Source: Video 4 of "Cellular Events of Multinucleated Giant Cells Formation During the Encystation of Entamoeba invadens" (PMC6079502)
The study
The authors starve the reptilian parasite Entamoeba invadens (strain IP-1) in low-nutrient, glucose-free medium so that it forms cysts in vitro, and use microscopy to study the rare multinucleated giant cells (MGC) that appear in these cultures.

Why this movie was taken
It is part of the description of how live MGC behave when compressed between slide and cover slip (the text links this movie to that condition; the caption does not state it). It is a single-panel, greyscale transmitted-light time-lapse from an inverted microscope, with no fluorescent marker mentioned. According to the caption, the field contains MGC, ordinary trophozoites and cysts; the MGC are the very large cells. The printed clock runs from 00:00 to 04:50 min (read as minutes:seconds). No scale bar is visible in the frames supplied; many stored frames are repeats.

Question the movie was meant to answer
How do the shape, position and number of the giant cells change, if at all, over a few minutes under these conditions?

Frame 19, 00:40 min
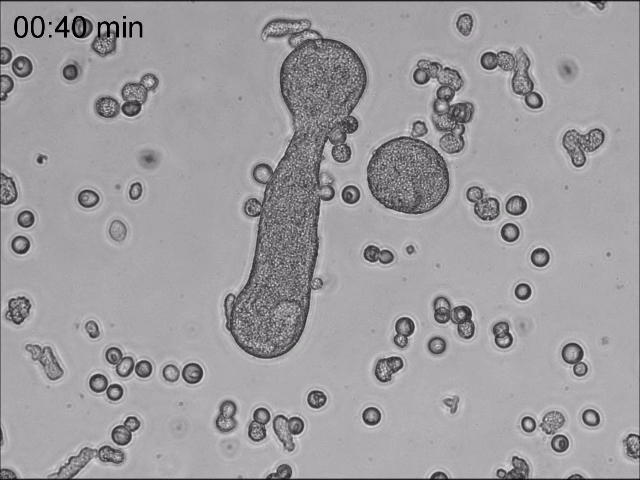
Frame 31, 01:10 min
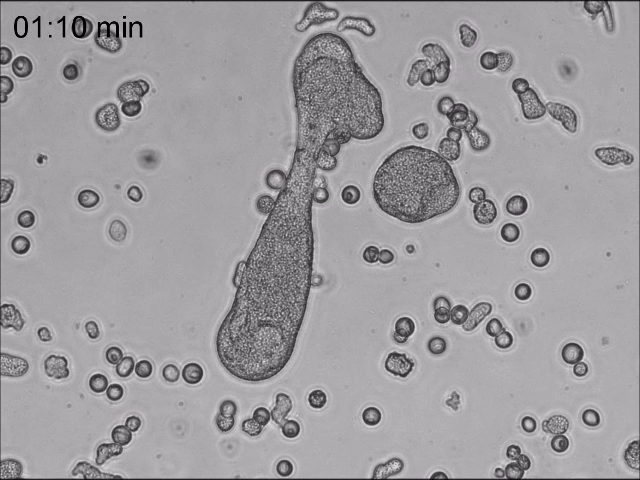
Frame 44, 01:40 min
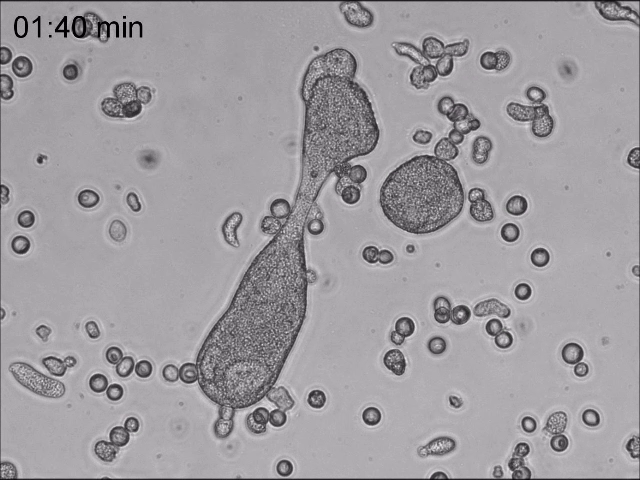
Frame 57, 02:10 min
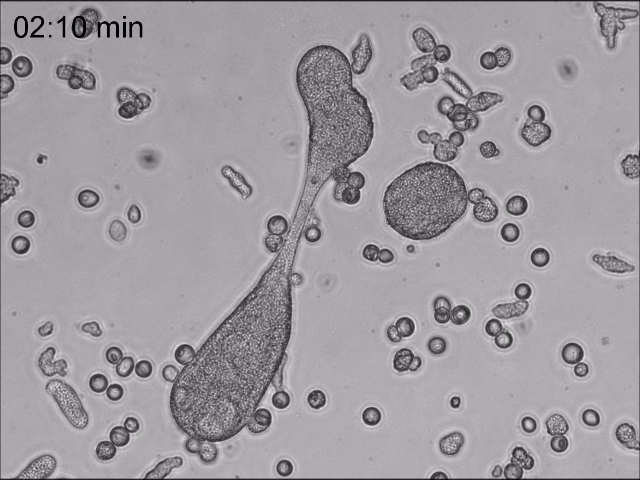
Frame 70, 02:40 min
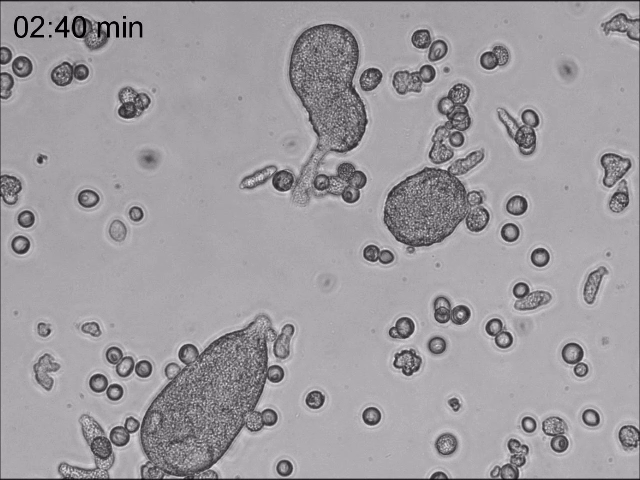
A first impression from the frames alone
A giant cell divides in minutes by opposed stretching, and most of the neck goes to one daughter. Seen: a waist forms by 00:40, thins to a continuous strand through 02:30 and has parted by 02:40. The small-cell groups flanking the neck recoil with the stalked daughter, while the bulb daughter keeps only a short blunt tip, so the break lies close to the bulb. No granular cytoplasm spills visibly and the daughters do not rejoin by 04:50. Known: cytofission of Entamoeba giants under confinement has been described. Inference: failure next to one body, not mid-neck, suggests a local weak point (stress concentration, cortical boundary or neighbour contact) and uneven inheritance of membrane and cortex.

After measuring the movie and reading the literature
Giant amoeba tears off-centre, leaving one daughter stalked
A giant Entamoeba cell stretches into a long neck that breaks off-centre within one 10-second interval, leaving one daughter with a temporary ragged stalk; a similarly lopsided break was seen in only 2 of 7 breaks examined.

What could not be tested comes first: the rupture falls between two images 10 s apart, and nothing marks membrane, cortex or force. Why the neck broke where it did is therefore open.

What is seen, in one cell, is that a giant amoeba tears in two. A waist is present by 00:40; the bulb end crawls away while the other end hardly moves (about 11 against 2 px in 10 s). By 02:30 a pale neck about 120 px long and little more than 10 px wide where measurable joins them. At 02:40 they are apart.

The break lay towards the bulb, as the first reader said. A pair of cells stuck at 117 and 135 px along the neck went with the upper daughter, and a cell at 165 px stayed with the bulb. That puts the break 70-95% of the way along, most likely near 75%. The upper daughter kept a stalk of about 63 px, the bulb a stub of about 20 px. Against a stronger reading, both sides recoiled by about 50 px, the bulb swallowed part of its own taper, attached cells can slide a little, and the stalk shrank to a small tag within two minutes.

Across the movies, 2 of 7 breaks left a long one-sided remnant. The other positive is Video_7 (about 95 against 22 px). Two breaks in Video_5, two in Video_8 and one in Video_9 did not. Both positives had long necks and no trophozoite at the site, but two cases cannot show a preference. In both, a passive rounded cell lay against or beside the neck near the break, so contact remains possible. Nor did the break coincide with the narrowest place I could measure, though cysts hide part of the edge. I favour plain mechanical failure of a stretched neck; a built-in weak point is not shown.

The paper prints this event in Fig. 4A and the Video_7 event in Fig. 4C, and describes giants tearing themselves apart at random sites under confinement. The passages read do not say where the neck breaks. Multinucleate Acanthamoeba likewise stretch a bridge until it breaks, and E. histolytica severs its bridge without help in 18 of 40 divisions. What remains new is a measured off-centre break and a passing stalk: a small detail of a known process.

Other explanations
Values overlap and are not exclusive. 
1. Neighbour contact sets the site (0.15-0.2). For: a rounded pair touches the neck at the upper edge of the bracket, and a dark nick lies on the opposite edge at s about 120 in frames 63 and 68. Against: the pair was carried passively for a long time. In Video_7 a rounded cyst-like cell also touches or nearly touches the neck close to the break (x=300-333), so contact is not excluded there either. 
2. Cut by a crawling trophozoite (0.05). For: reported in Fig. 5B, and trophozoites surround breaks in Videos 8 and 9. Against: none at the neck at 02:30 or 02:40; the nearest is roughly 50-70 px away. A visit within the 10 s gap is unlikely but not seen to be absent. 
3. Mid-neck break with fast absorption on the bulb side (0.1). For: the bulb absorbs its cone within 10 s. Against: landmarks at s=135 and 165 part to opposite sides. 
4. Weak neck-body junction or cortical boundary (0.15). For: main and Video_7 break off-centre. Against: 5 of 7 breaks leave no long one-sided remnant, and in both positives a stub remains, so failure is within the neck, not at its root. 
5. Splice or display artefact (<0.02): Fig. 4A shows the same 02:30 and 02:40 images and fixed cysts keep their places.

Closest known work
PMC6079502 (opened, passages and figures): source; same event. Left as new: only the measured off-centre break and the temporary stalk. 
PMC7374626 (opened, passages): multinucleate Acanthamoeba pulled apart in opposite directions, tension appears to build in a cytosolic bridge until it breaks; same kind of process, unconfined and adherent, break position not given in passages read. 
PMC2659751 (opened, passages): E. histolytica bridges severed mechanically without help in 18 of 40 divisions, with helpers in 14, rejoined in 8; break position not given in passages read. 
PMC10543420 (opened, passages): review repeating giant-cell cytofission under confinement. 
PMC2645504 (abstract only): model of locomotion and cytofission. 
PMC6174351 (abstract only): one-sided cutting of an animal midbody bridge; similar outcome, different mechanism.

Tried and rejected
Automatic edge tracing failed where cysts touch the neck (s=100-150), so whether the break was at the narrowest point is open. Body areas merge with neck and neighbours and the bulb is clipped by the frame from about 02:20, so daughter sizes and later speeds are not reported. Absorption and shedding of the stalk could not be told apart. A built-in weak point and lasting unequal inheritance were dropped as unshown. The statement that opposed pulling is equal was dropped. In Video_8, frames 117-143 showed no break, frames 220-267 showed two. My earlier count of 3-4 scorable breaks was raised to 7.

